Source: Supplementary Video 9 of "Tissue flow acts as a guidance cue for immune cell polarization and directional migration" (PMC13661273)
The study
The authors dissect the anterior ventral blood island (aVBI), with its ectoderm and mesoderm layers, from stage-18 Xenopus laevis embryos, culture it on fibronectin-coated dishes, and film embryonic myeloid (EM) cells, the first immune cells of the embryo, to ask what directs their movement.

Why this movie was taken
It is one of the tests for chemical attraction. The authors considered that the cut edge of an explant might release ATP, as a wound does, so they added apyrase, an enzyme that breaks down ATP. Left panel: control explant; right panel: apyrase-treated explant (labelled in the first frame). Green: the EM cell lineage, most likely labelled by fluorescent dextran injected into the two C1 blastomeres (the label is not stated for this movie). Grey: transmitted-light view of the explant. The printed clock runs from 0 to 1195 min over 240 frames, about 5 min apart. Scale bars 200 µm.

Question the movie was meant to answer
Does the movement of EM cells, in speed and directional persistence, differ between explants with and without apyrase?

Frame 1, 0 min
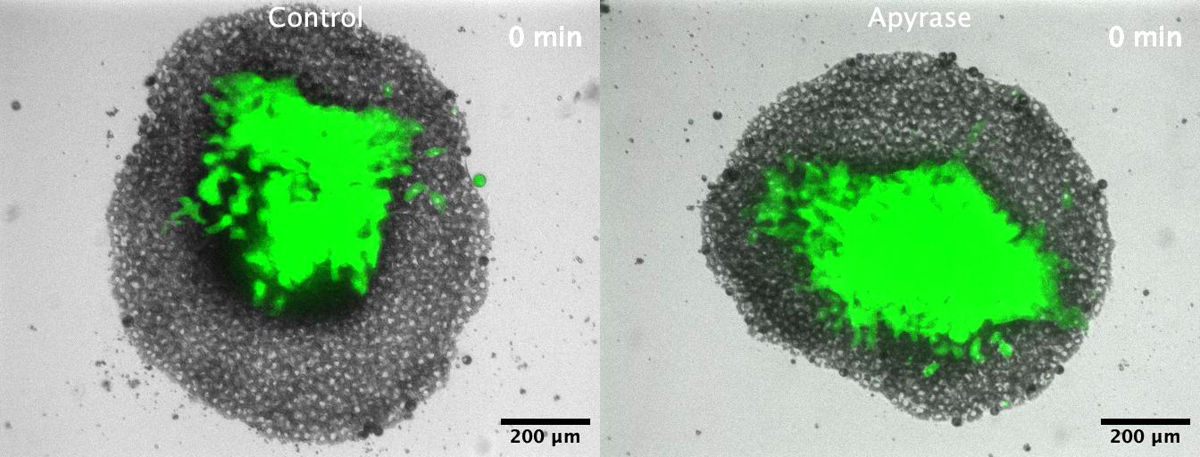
Embryonic myeloid (EM) cells, the frog embryo's first immune cells, still sit mostly packed in their birthplace. Each explant is an anterior ventral blood island: mesoderm that produces these cells, together with the ectoderm over it, both cut from the embryo and laid on fibronectin. In the intact embryo, EM cells leave this region and crawl through the tissues before circulation can carry them, and in other work they gather at wounds. The explant's cut margin might act as a wound. Damaged cells can leak ATP, which attracts some immune cells in other systems, and apyrase would destroy it. If ATP guides or drives EM cells here, their speed or persistence should fall in the treated explant.

At clock 0, the lineage label, probably dextran, marks a dense central mass in both explants, too bright to resolve single cells. Dispersal has just begun or was already under way before filming: ragged clusters and a few separate, some elongated, cells lie outside the mass, notably on the close-up flank of the apyrase explant. Unlabelled tissue surrounds them as a broad, granular rim, its texture probably from yolk-laden cells. The masses differ in shape and distance from the margin, so the two explants do not start alike, and one frame reveals neither speed nor direction.

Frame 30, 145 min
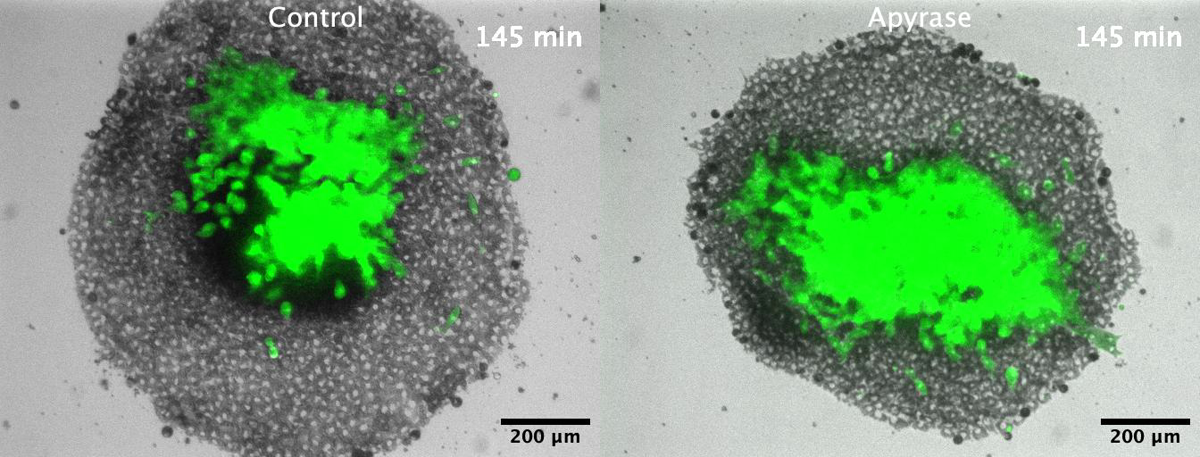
The control EM population is starting to break up into individual cells. On its looser flank, large clumps separate into many rounded or short, elongated cells, while a thin strand reaches toward the rim and then breaks, leaving a small labelled piece ahead of the group. Most of the population stays packed, so cells probably loosen their contacts before travelling.

Some cells are already migrating. Beside the control mass, what seems to be one cell moves about 200 µm between 25 and 145 min, largely parallel to the nearby cut edge, which simple attraction to that edge would not predict. Apyrase has not blocked dispersal: treated cells also leave the mass and several near the margin. At one corner of the treated mass, labelled tissue passes the unlabelled rim by 25 min and spreads onto the dish as a coherent, broad-ended sheet with pointed tips, so these cells probably grip fibronectin while staying joined.

Both explants are also spreading, the control slightly more, probably because their cells grip and crawl on fibronectin. This carries EM cells outward passively, so displacement overstates their own crawling, and the dense masses still hide any difference in speed or persistence.

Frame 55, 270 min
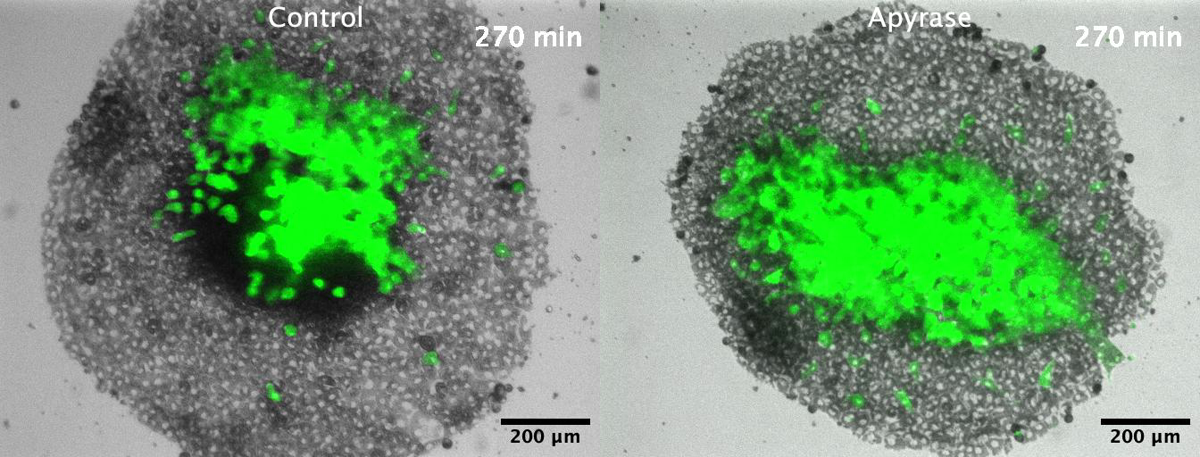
EM cells in the apyrase explant are now switching from cohesive clusters to single cells. On the close-up flank, connected strands resolve into separate rounded or wedge-shaped cells, and from about 210 min dark gaps open within the mass. Weakening contacts are the likely cause, with tissue spreading also pulling cells apart; unlabelled cells may fill the gaps. The control continues to loosen, but many of its freed cells stay beside the mass, so separation alone does not guarantee rapid travel.

Free cells with apyrase alternate between round and elongated shapes, as crawling cells do. One appears to move about 80 µm along the nearby margin, while another moves outward, partly carried by the spreading tissue. In the control, one cell travels outward mainly before 210 min and then slows, and another seems to turn back. EM cells do not accumulate at either margin, and motility clearly continues with apyrase, although a modest effect on speed or persistence would need tracking.

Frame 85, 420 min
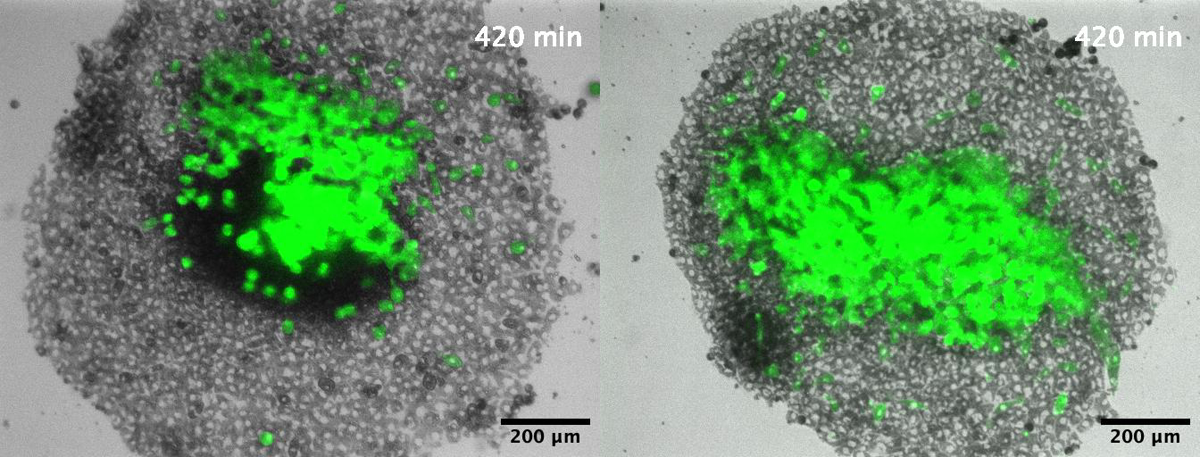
Control EM cells keep separating from the upper part of their birthplace, so more single cells lie in the surrounding tissue, while a dense core persists. Release does not make them equally motile: over the thick, dark tissue beside the core, a rounded pair barely moves in 150 min, while nearby cells elongate at its border. Beyond it, one cell travels about 100 µm outward, mostly after 320 min, so it pauses and advances, with some help from tissue spreading. Local adhesion or differing readiness to crawl could explain this mixture. A round labelled cell outside the margin is displaced abruptly between 345 and 370 min, probably detached and drifting.

With apyrase, the mass opens further into individual and elongated cells, and its corner projection lengthens into a strand bending along the margin. This suggests that adhesion or the tissue boundary guides these cells. Dispersal and shape change therefore continue with apyrase, but uneven movement in the control means a few cells cannot establish equal speed or persistence.

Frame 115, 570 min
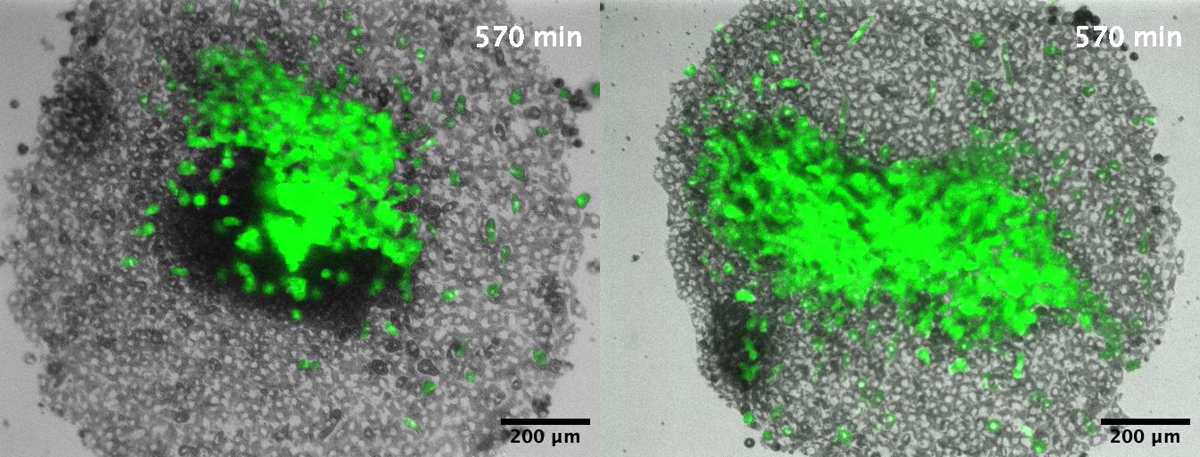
EM cells in the control are still being released from a persistent core, but detachment often leads to little travel. At the core's pointed end, a few cells form a short bridge to a nearly stationary neighbour by 545 min; it breaks by 570 min, leaving a small clump, so contacts are probably remade as well as lost. The rounded pair on the thick, dark tissue has now scarcely moved in 300 min, which fits local adhesion or low readiness to crawl. In the thinner surrounding tissue, cells are more scattered, and one is near the spreading margin by 520 min, then advances little.

The apyrase population keeps loosening. Its separate cells include very long, thin ones, consistent with crawling, and a few lie near the margin, though no band builds up in either explant. The strand along the edge persists until 545 min, then becomes shorter and patchier, through retraction, dispersal or cells leaving focus. Cells therefore still disperse and change shape under treatment; equal speed or persistence remains unproven.

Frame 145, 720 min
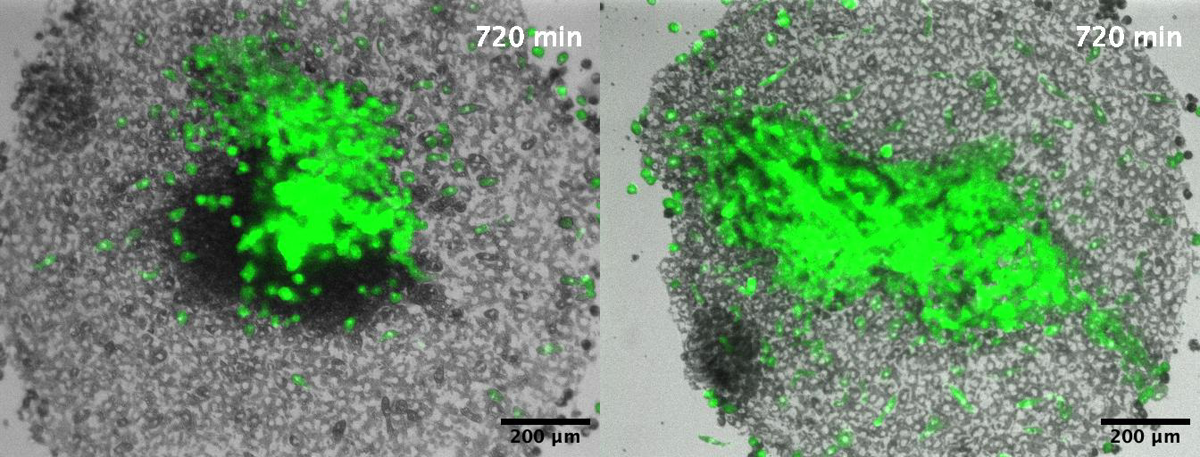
EM cells are now reaching and crossing the explant margin, including where ATP should be depleted. With apyrase, labelled cells appear at and beyond the flank nearest the mass from about 600 min and number roughly a dozen there by 720 min. At least some move by themselves on the bare dish: two leave the edge between 670 and 695 min, one going about 85 µm in 25 min, then both turn back along separate paths and one rejoins the margin by about 715 min. Drifting debris would not be expected to do this, so these cells probably crawl on fibronectin and return to the tissue. The mass's closeness to that flank could explain the number, and others may still have been shed, since unlabelled round cells lie outside too.

Control cells reach their margin as well: from about 620 min several labelled cells sit at or outside it, some in small clumps, so edge arrival is not a feature of apyrase alone.

The apyrase strand has re-extended as a chain of cells toward the margin, so its earlier shortening was temporary. In the control, the upper population thins into scattered cells, while the core persists. A bridge at its tip re-forms at 595 min and separates by 620 min, supporting reversible contacts. Rounded cells on the dark tissue still travel little.

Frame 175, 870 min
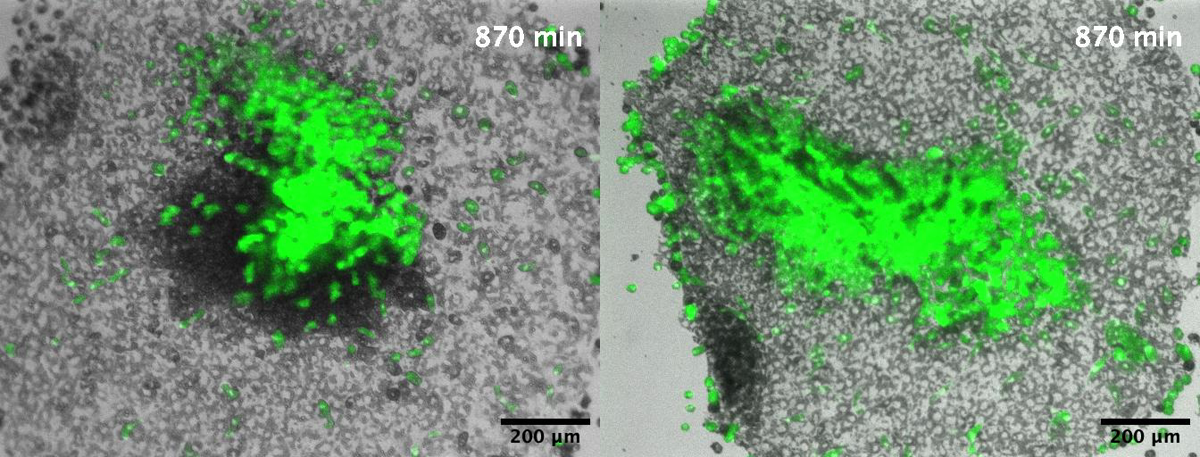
EM cells now collect at the explant's edge in both conditions. With apyrase, the cells beyond the close-up flank at 720 min have become a discontinuous row along it by 870 min, with smaller groups at the opposite margin; cells at the visible edge rise from about 30 to nearly 50. The control's edge has largely spread out of view, but where a stretch remains, labelled cells line it by about 745-775 min and form a clump there by 870 min. Edge accumulation therefore neither results from apyrase nor is abolished by it, although the numbers cannot be compared fairly. If the enzyme is active, this argues against a strict need for extracellular ATP, but it does not prove attraction to the edge: cells may stop where their substrate changes, or clump with shed cells. The lower part of the treated flank also pulls inward, mostly between about 745 and 845 min, so tissue retraction brings the edge toward some cells.

The treated strand thins and breaks by about 770-795 min, leaving a persistent clump near the margin, so contacts within the clump apparently outlast its link to the mass.

In the control, the bright core persists while cells around it separate further. On the dark tissue below it, many rounded cells give way to elongated ones by 870 min, several pointing outward, as crawling cells do, though one such episode does not show a lasting gain in motility.

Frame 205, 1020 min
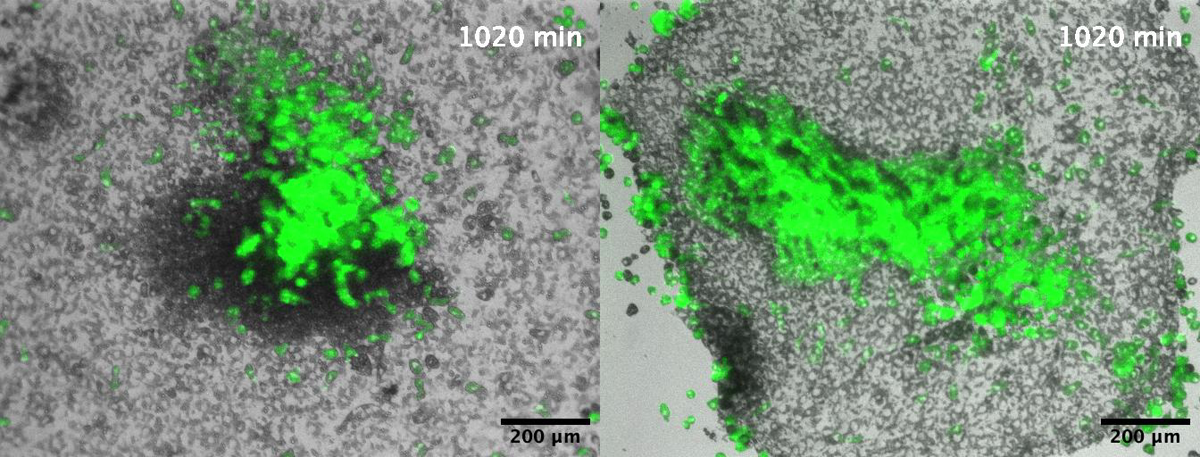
EM cells in the control are remaking contacts while their population disperses. Between 870 and 995 min, a group beside the persistent core draws into a compact clump with only a narrow link to it, probably as adhesion within the group outlasts its outer contacts. On the dark tissue below, many cells are round again by about 945-970 min, so elongation there is transient; a few then gather into a clump that becomes a curved chain by 1020 min.

With apyrase, the edge row becomes patchier and clumped, so cells are held there but still rearrange. Unlabelled round cells also appear outside, which supports shedding as one source of the outlying cells. From about 900 min the opposite margin begins to draw inward, opening a notch over bare dish by 945 min, and labelled cells line the notch or lie just beyond it by 1020 min. Tissue retraction therefore exposes some cells that were at the edge. The mass keeps opening, and its detached clump loosens, so dispersal continues under treatment, and no stop in motility accompanies it.

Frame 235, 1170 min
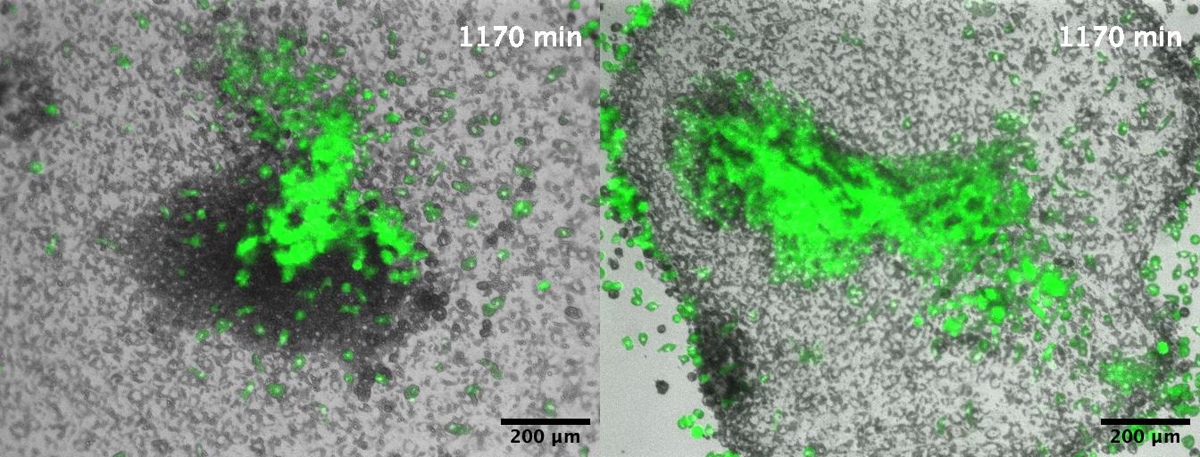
The control EM core, compact for most of the film, is now eroding. It narrows and gaps open through it by 1170 min, while the population above thins into scattered cells; the label is also dimming, so part of the shrinkage may be fading. Cells below it do not keep their contacts: the curved chain breaks into mostly separate, rounded cells by 1045 min, and a new strand from the core's tip reaches over the dark tissue at 1045-1070 min, then is gone by 1095 min. The side clump stays nearly in place, so adhesion still holds some cells while others leave.

With apyrase, EM cells come out of the opposite margin onto bare dish. Between about 1035 and 1075 min labelled cells emerge from the tissue edge there; one stretches into a spindle with its tail toward the tissue, and others turn angular while round neighbours stay still. These shapes show attachment and probably crawling, so the outlying cells are not all passively shed. The same margin keeps drawing inward and darkens, probably as the tissue contracts and thickens, which exposes further cells, and many lie beyond it by 1170 min. The clump near the margin keeps loosening. If the enzyme is active, neither dispersal nor exit from the tissue strictly needs extracellular ATP.

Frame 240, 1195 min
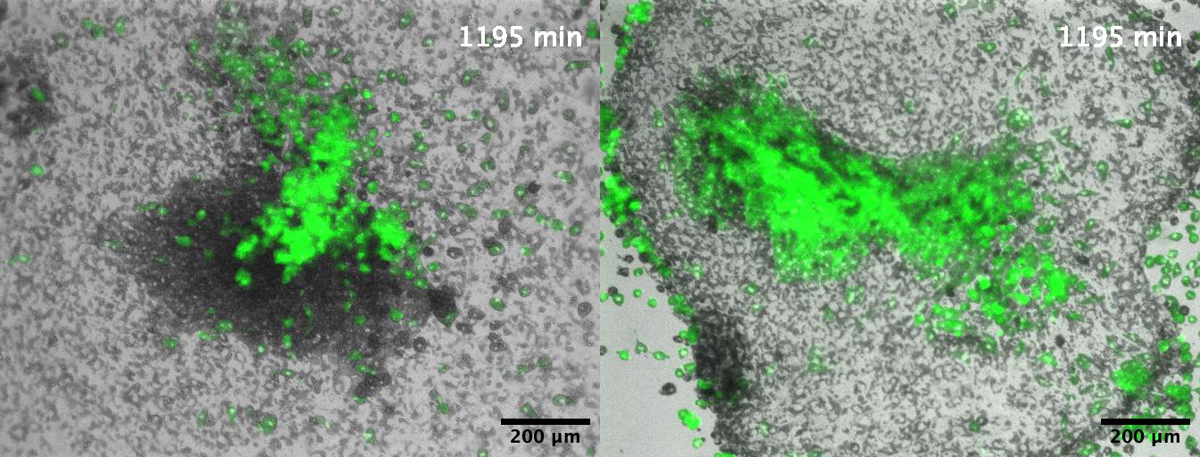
EM cells in the control are still loosening from one another as the film ends, and this happens at the edges of groups rather than throughout them. The side clump beside the core loses its compact outer end: between about 1175 and 1195 min, small cells string out from it toward a knot of unlabelled cells, which tightens over the same period. Adhesion is therefore probably weakening among EM cells while other cells hold together. On the dark tissue, a labelled cell is long at 1185 min, bent at 1190 min and short by 1195 min, if it is one cell, so shape changes can take minutes while net travel remains small. A gap in the core partly closes, so its erosion is not steady.

With apyrase, cells in the detached clump rearrange around a small gap, and edge groups persist. EM cells thus remain dynamic under treatment to the end. Over the whole film, separable cells move alike in the two explants: about 0.6 µm/min sampled every 25 min, with net travel about two thirds of path length over 100 min. If apyrase is active, extracellular ATP is not strictly required for dispersal, and no loss of speed or persistence appears, although replicate explants are needed to generalise.

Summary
Embryonic myeloid (EM) cells leave a packed birthplace by loosening contacts and then crawling singly, while the explant spreading on fibronectin carries them outward passively. At 0 min both explants hold a dense labelled mass with a few cells outside. By 145-270 min clusters on the flanks break into single cells that alternate between round and elongated shapes, with and without apyrase. Movement is uneven: some control cells travel about 100-200 µm, while others on the thick, dark tissue barely move for 300 min. Contacts are probably remade as well as lost, since control bridges and clumps form and break between 545 and 1045 min. By 720 min separate cells are scattered widely through both explants. Labelled cells reach and line the margin with apyrase from about 600 min, and also the visible part of the control margin from about 620 min. Some treated cells crawl onto bare dish. The control core erodes late, partly perhaps because the label dims, and by 1195 min both explants still keep a dense remnant amid dispersed cells.

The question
For this pair of explants the answer is no detectable difference. Among separable cells, mean speed sampled every 25 min is 0.62 µm/min in the control and 0.66 µm/min with apyrase (190 and 216 tracks; ratio 0.97-1.14). Directional persistence, as net over path length in 100 min, is 0.65 in both. Subtracting local tissue flow, about 0.2-0.35 µm/min, leaves medians of 0.47 and 0.46 µm/min and persistence near 0.6 in both. A 30% fall in speed would have been detected. If the enzyme was active, extracellular ATP is needed for neither motility nor dispersal here. Limits: one explant per condition, cells inside the dense masses not tracked, very fast or crowded cells probably lost, and no measure of ATP.

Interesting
EM cells collect at the margin in both conditions (about 745-1195 min), and do so in the control explant of the study's Supplementary Video 10. They may stop where their substrate ends, clump there, or respond to a cue other than ATP. With apyrase, two cells leave the edge and turn back (670-715 min), and later cells spread on the dish beside a retreating margin (1035-1075 min), so shedding is not the whole cause. I am confident of the accumulation but not its cause. Tracking cells in explants with fully visible margins, on different substrates, would separate arrival, retention and shedding.

Control EM cells on thick, dark tissue stay rounded and nearly stationary for hours, elongate by 870 min, then round up again. Tissue thickness, adhesion or crowding may gate crawling. Confidence is moderate for the behaviour and low for the cause. Confocal imaging of depth, with adhesion and actin reporters, would test this.

EM groups separate unevenly: a labelled strand in the apyrase explant spreads past the margin early (25-345 min), shortens and re-extends (545-720 min), and leaves a persistent clump. Reversible cell-cell adhesion could set the timing of release. Confidence is moderate, because cells may also leave focus. Imaging tagged cadherins while raising or lowering their levels in EM cells would test it.

